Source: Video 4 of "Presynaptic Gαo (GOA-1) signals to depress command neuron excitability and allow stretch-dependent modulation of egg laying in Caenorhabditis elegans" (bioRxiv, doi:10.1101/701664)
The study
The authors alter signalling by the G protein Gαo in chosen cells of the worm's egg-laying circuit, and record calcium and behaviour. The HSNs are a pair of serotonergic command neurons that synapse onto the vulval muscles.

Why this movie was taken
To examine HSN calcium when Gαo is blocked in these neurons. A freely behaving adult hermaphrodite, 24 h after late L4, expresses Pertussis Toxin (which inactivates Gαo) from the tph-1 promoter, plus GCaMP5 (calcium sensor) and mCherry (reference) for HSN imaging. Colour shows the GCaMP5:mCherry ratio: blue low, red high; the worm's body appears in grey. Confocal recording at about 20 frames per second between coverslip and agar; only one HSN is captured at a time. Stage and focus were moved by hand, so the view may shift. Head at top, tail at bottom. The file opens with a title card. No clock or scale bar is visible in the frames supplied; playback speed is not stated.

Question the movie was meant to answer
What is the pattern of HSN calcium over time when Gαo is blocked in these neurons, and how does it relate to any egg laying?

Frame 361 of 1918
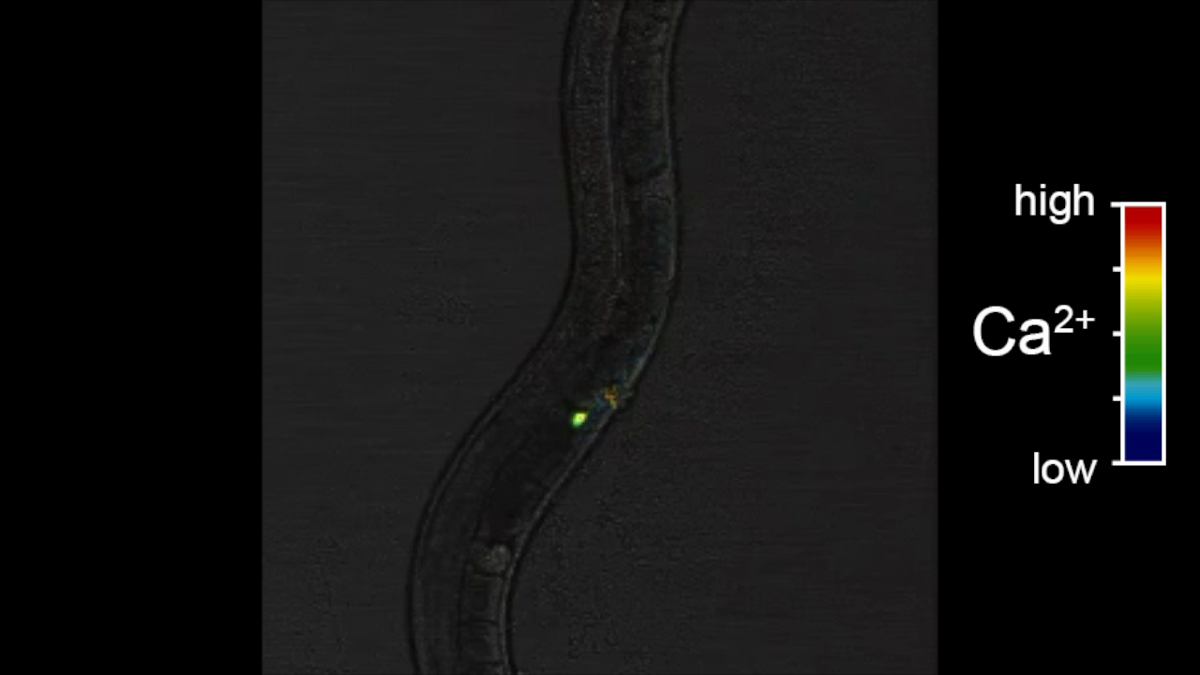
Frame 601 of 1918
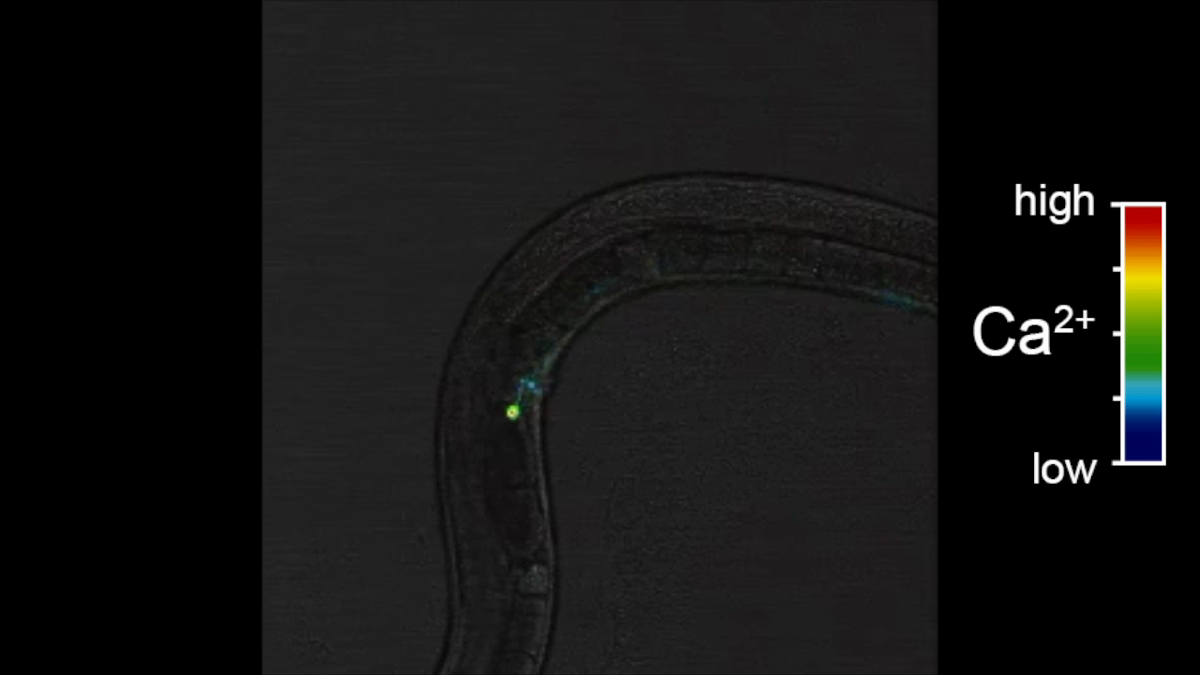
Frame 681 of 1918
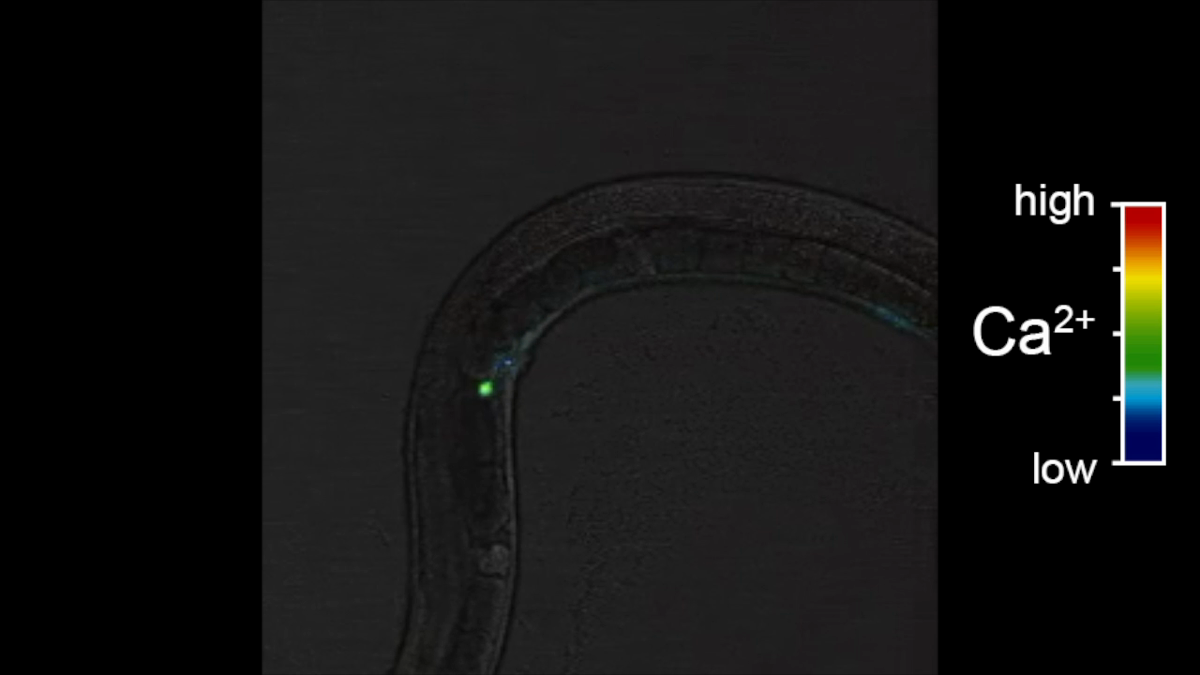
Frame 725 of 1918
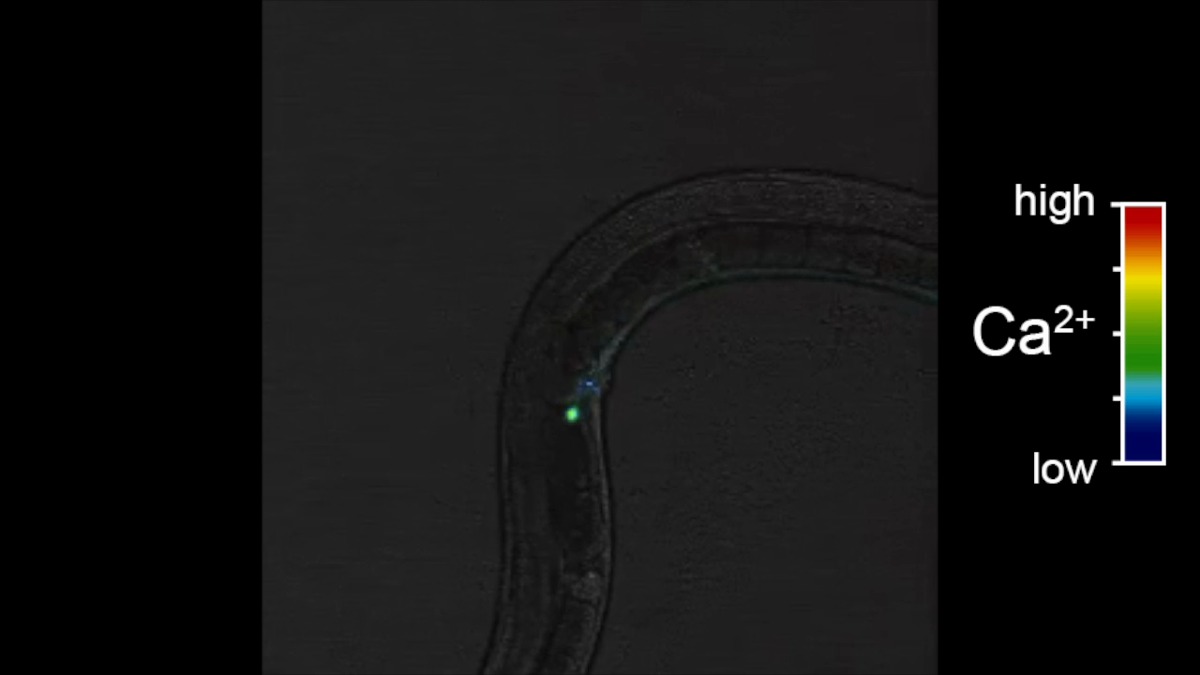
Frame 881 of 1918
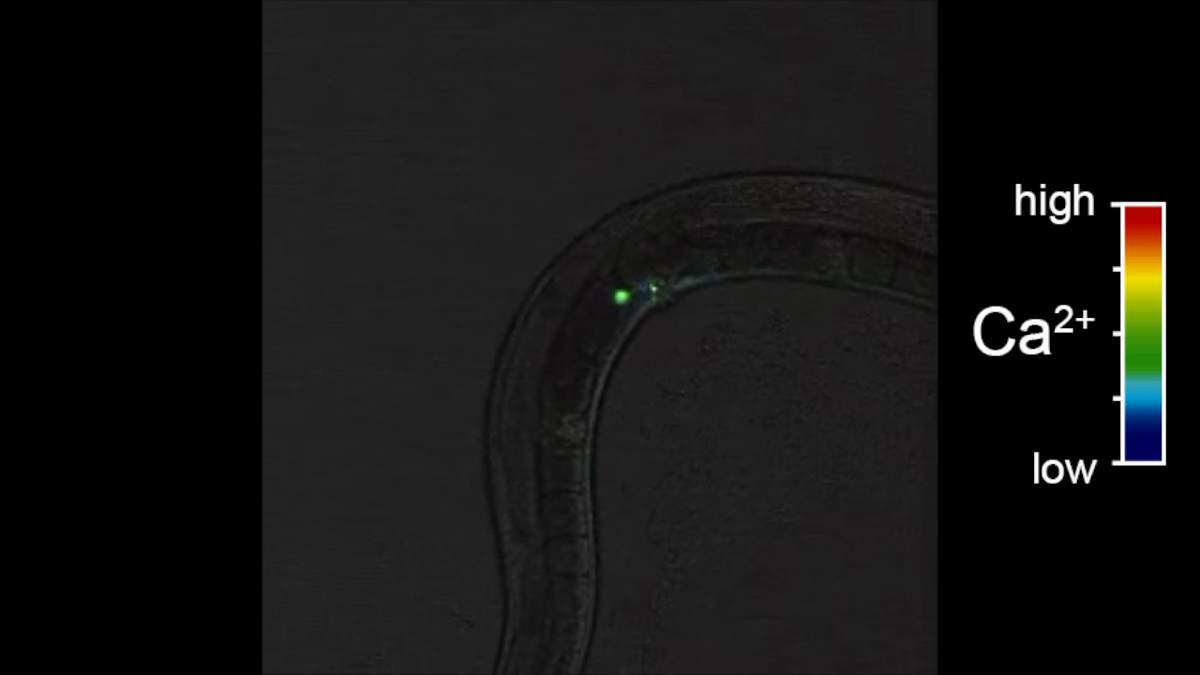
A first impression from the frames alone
The laid egg was probably already in the uterus during the three transients that laid nothing. Seen: the expelled egg has one unequal cross-wall, as in a two-cell embryo, and a rounded outline sits beside the vulva before release. Established: an embryo needs tens of minutes after fertilisation to reach two cells. The clip lasts only about 1.5 minutes if played at recording speed, so this egg was fertilised well before it began. Inference: an entirely empty uterus cannot explain the earlier failures. The egg was either not positioned at the vulva or the muscles did not contract fully. This refines the summary's egg-scarcity explanation: position or muscle recruitment may be limiting. At about 1.9 transients per minute, such an egg would have sat through tens of HSN transients.

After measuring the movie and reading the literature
Egg probably waited through three nerve pulses
In one worm whose egg-laying neuron lacks its normal brake, an egg-shaped body, probably the two-cell egg laid at the end, appears to lie over the vulva from the start of the clip, so three neuron pulses laid nothing although an egg was very probably there; why they failed was not measured.

The first reader argued that the egg laid late in this clip was already in the uterus while three HSN calcium transients laid nothing. That holds in this one animal, with one release. Why the transients failed is untested, because vulval muscle was not imaged.

The laid egg has one transverse wall dividing a larger from a smaller cell, stable over about 100 frames as egg and worm move. Reaching two cells takes tens of minutes (established knowledge), and the clip lasts about 90 s at the stated 20 fps, so fertilisation came before it (inference).

Its position is less certain. I aligned frames on the HSN soma and vulval synapse and took registered medians. A rounded body with a bright posterior rim lies dorsal to the vulval synapse from the first frames to release and is not seen afterwards. Single frames during the failed transients did not show it clearly. One pre-lay template correlates at 0.59-0.65 with the three failed transients and 0.23-0.26 after laying. But a second template misses the second transient (0.17), a post-lay template scores 0.51 on the first, and correlation already drops at 1781-1796. Only the third passes every test. That the body is the laid egg is inferred.

HSN calcium does not obviously separate success from failure: the four colour-scale peaks are similar. Posture separates them partly. The second and third transients came with the ventral side concave, +43 to +23 degrees; release came at -16. Yet the first came at -11 to -18 and laid nothing, and the fourth's own HSN peak came at +18, close to the third. Posture is therefore a candidate, not a demonstrated cause.

Most of this is ordinary. Collins and colleagues (PMC5142809) found in wild type that 11% of HSN transients accompany release, that size does not predict it, and that releasing ones peak when the vulva is relaxed. The source paper's Figures 3A and 4C show many transients and few eggs under Pertussis Toxin; its text calls laying limited by egg production and almost immediate once eggs reach the vulva. I found no report there of egg position during failed transients.

What is left is small: in one toxin-expressing animal, an egg probably waited over the vulva through three of three earlier transients, so egg supply was not the only limit in this clip. None of five other movies opened could test it. Imaging uterus and vulval muscle together would decide.

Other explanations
1. Uterus empty during the failures: about 3%. Against: two-cell stage with a clip of about 90 s, and the outline.
2. Egg in the uterus but away from the vulva until T4, or the body is a second egg: about 12%. Against: the same outline precedes T1, T2 and T4 and is not seen after laying. For: faint during T1 and T3.
3. Fixed anatomy lost by posture or focus after laying: about 8%. Against: bend is -12 to -16 at 1730-1797 with the body visible and -19 to -21 after 1800 without it. For: the post-lay template scores 0.51 on T1. Manual focus change is not excluded.
4. Cross-wall is an optical fold: about 4%; it is stable over about 100 frames.
5. Several transients must add up in the muscle, or fine entry of the egg into the canal is limiting: neither excluded, neither testable with one release.
6. Distorted playback: unlikely. Spacing of 332-530 frames is 17-27 s at 20 fps, within the Figure 3B range.

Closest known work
PMC5142809 (Collins 2016, eLife; passages opened) is nearest. Same: most HSN transients fail (11% accompany release), size does not predict release, releasing ones peak with the vulva relaxed. Differs: normal Go signalling, and it does not pose egg scarcity as the reason for failures in the passages read. Left as new: one PTX animal in which an egg probably lay over the vulva through three failed transients.
Source preprint 10.1101/701664 (opened): frequent transients, early-stage eggs, laying limited by egg production.
PMC6363226, PMC12633729, PMC11722301: search results only, not opened. A check found no closer paper.

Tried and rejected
First tracker lost the soma between about 725 and 1009; replaced by one covering 437 of 450 frames. Single-frame zooms during the failed transients showed no clear egg outline; registered medians did. One run failed on a library argument. Video 3 tracking unusable. Soma-to-synapse distance did not mark release (T1 40.3, pre-release 40.9 px) and was dropped. The 1400-1670 score of 0.86 is not used: it contains its own template.

